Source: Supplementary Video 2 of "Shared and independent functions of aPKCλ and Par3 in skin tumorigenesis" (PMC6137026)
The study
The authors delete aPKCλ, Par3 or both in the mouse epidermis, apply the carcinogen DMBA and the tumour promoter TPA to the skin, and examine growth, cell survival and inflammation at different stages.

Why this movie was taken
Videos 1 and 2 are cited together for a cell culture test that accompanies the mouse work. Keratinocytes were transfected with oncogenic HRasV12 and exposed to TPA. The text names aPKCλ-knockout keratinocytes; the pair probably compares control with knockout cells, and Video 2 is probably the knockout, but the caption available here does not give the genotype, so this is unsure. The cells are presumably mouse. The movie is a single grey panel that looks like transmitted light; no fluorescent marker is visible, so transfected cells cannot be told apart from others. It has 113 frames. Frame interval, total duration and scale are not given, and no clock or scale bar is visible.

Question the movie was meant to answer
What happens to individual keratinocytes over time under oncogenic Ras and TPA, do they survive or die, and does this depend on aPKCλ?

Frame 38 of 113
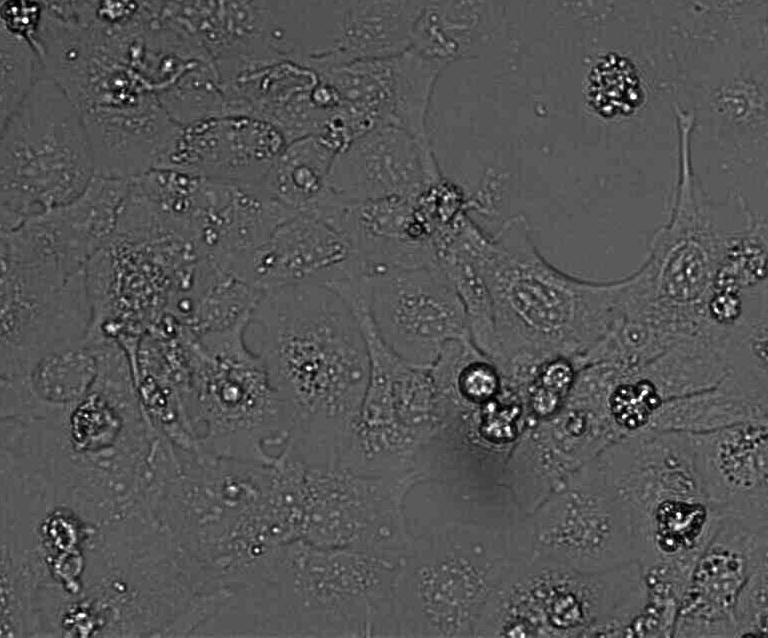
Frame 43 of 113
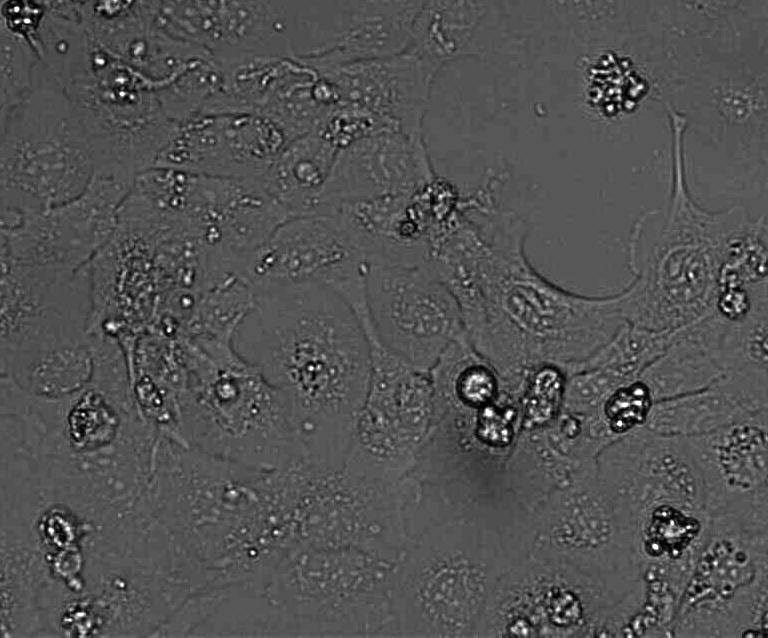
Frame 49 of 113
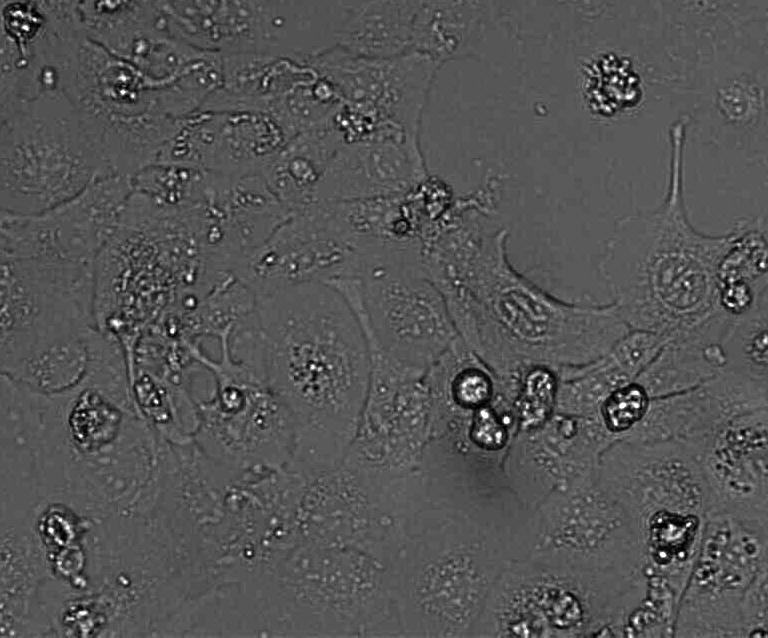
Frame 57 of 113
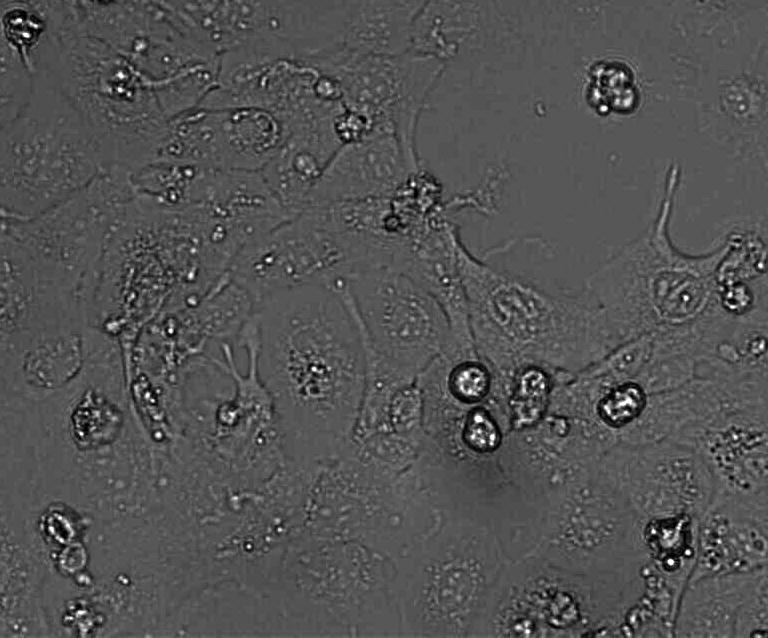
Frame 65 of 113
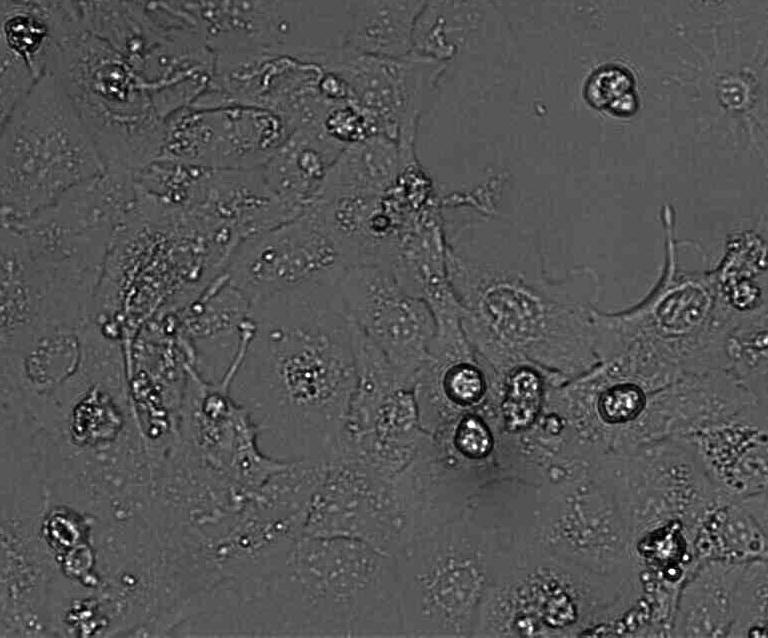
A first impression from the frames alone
Three corpse-like beaded bodies become smooth refractile spheres within a similar window. Seen: all three start as tight clusters of bright beads. The body beside the collapsed cell passes through large lobes at about 42-52 to a dark-rimmed oval by about 55-61 and keeps that form to 113. The stalled sphere's partner smooths between about 45 and 57, and the isolated body merges into one large sphere by about 65. Known: living cells can withdraw blebs, and cells pulled back from apoptosis (anastasis) can lose apoptotic shape; dead fragments can also coalesce or swell. Inference: beaded form alone is not a reliable death score in this assay. Stable rims for about 50 further frames argue against simple rapid lysis but do not prove life. None visibly respreads.

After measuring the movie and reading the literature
Blebbing skin cells fall smooth and still
In one movie, three of six beaded or blebbing skin cells examined lost their beads and became compact, smooth-edged bodies that did not spread again within the movie; whether they were dying or alive was not tested.

No viability test can be run on this movie, so whether these cells are dying or alive stays open. It shows aPKCλ-deficient primary mouse keratinocytes from an HRasV12-transfected culture given TPA, one image per minute.

The shape change is real in 3 of 3 named bodies and in 3 of 6 beaded or blebbing bodies examined in the field. The isolated body is the clearest: a wide rosette of beads draws in, stays beaded to about minute 48, coarsens into a few lobes by minutes 53-58 and has one rim by about minute 68. Texture drops at about minute 55 in two bodies. The third compacts at about minute 43 by area; its texture change is weaker and comes earlier. The timing is similar only loosely. Sharpness has no step then, and a nearby beaded body later becomes rougher, so focus does not explain it.

Before smoothing the bead pattern is remodelled within minutes: in the isolated body the three-minute correlation is 0.36-0.64, against 0.76-0.91 for static debris; afterwards it is 0.95-0.97. The other two change in the same direction, less cleanly: one ends no stiller than debris, the other falls back to 0.74 while moving. Two bodies that do not smooth, one here and one in the control movie, also become still, so stillness is not specific. The beads were nevertheless not inert at the start, and the simplest reading is blebbing that ends. Projected area falls 13-26% in 3 of 3, against swelling, though volume is unmeasured.

The cause is inference. Apoptosis in another cell type runs from extensive blebbing to ceased blebbing with shrunken cells (PMC2363987), and 0 of 3 respread here. One smooth-rimmed neighbour collapses at minutes 25-34, so a rim is no proof of safety. None of the three collapses, however. I favour late apoptosis at about 55%. The main rival, at about 32%, is living rounded cells whose blebbing subsides (PMC4807848; PMC6414319, a check, where such cells then spread). Recovery from apoptosis is unlikely here (PMC10329692).

The reader's caution that beaded form alone does not score death is fair and already known; rescue is not supported. The paper cites the videos once, for increased apoptosis; the figure cited with them is a deletion blot, and caspase-3 counts come from tissue. The control movie has no comparable body, so genotype dependence is untestable. A membrane-impermeant dye with a caspase reporter would decide.

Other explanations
1) Living, detached or rounded cells whose blebbing subsides, about 32%. For: rounded cells store spare surface in bleb-like protrusions (PMC4807848); C begins as a wide rosette and draws in; rims last 45-70 minutes. Against: living hESC that stop blebbing attach and spread (PMC6414319), seen in 0 of 3 here. Not separable from the lead without dye, caspase reporter or replating.
2) Recovery from apoptosis (anastasis), about 5%. For: blebbing can be reversed (PMC10329692). Against: those recoveries followed stressor removal and regained normal form; here TPA stays on and 0 of 3 respread.
3) Passive swelling or coalescence of dead fragments, about 6%. For: beads do merge into lobes in C. Against: minute-scale remodelling beforehand, and projected area falls in 3 of 3. Height is unmeasured, so volume is not excluded.
4) Focus change or compression, about 2%. Against: no sharpness step; D behaves differently.

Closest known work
Nearest: PMC2363987 (opened by keyword): medulloblastoma cells pass from extensive blebbing to a stage where blebbing has ceased and cells are shrunken. Same order; differs in cell type, trigger and sampling (stills at 16 and 24 h in the passages read). Left as new: only minute-by-minute views of three keratinocytes, with coarsening into lobes clear in one.
PMC6414319 (opened): dynamic and apoptotic blebbing in hESC; living cells that stop blebbing attach and spread. Same caution about blebs; differs because no spreading occurs here.
PMC4807848 (opened): rounding cells hold excess surface in bleb-like protrusions; differs in not following smoothing in the passages read.
PMC10329692 (opened): neuronal lines recover from profound blebbing after ethanol removal; differs in full recovery after washout.
PMC5655817, PMC6170572 (abstracts only): anastasis reviews.

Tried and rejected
Focus or drift artefact: rejected. Swelling: projected area falls in 3 of 3, volume not measured. Tight synchrony: rejected. Stillness as a specific sign of smoothing: rejected, since D and a Video 1 body become still without smoothing. First turnover measure without rotation alignment agreed in direction for A-C, but its empty-background and nucleus controls were erratic (0.08-0.93) and uninformative; D's track merges with debris after about frame 60 and its area there was not used. Genotype comparison: one field each. Searches for keratinocyte or Ras cases gave no closer match.

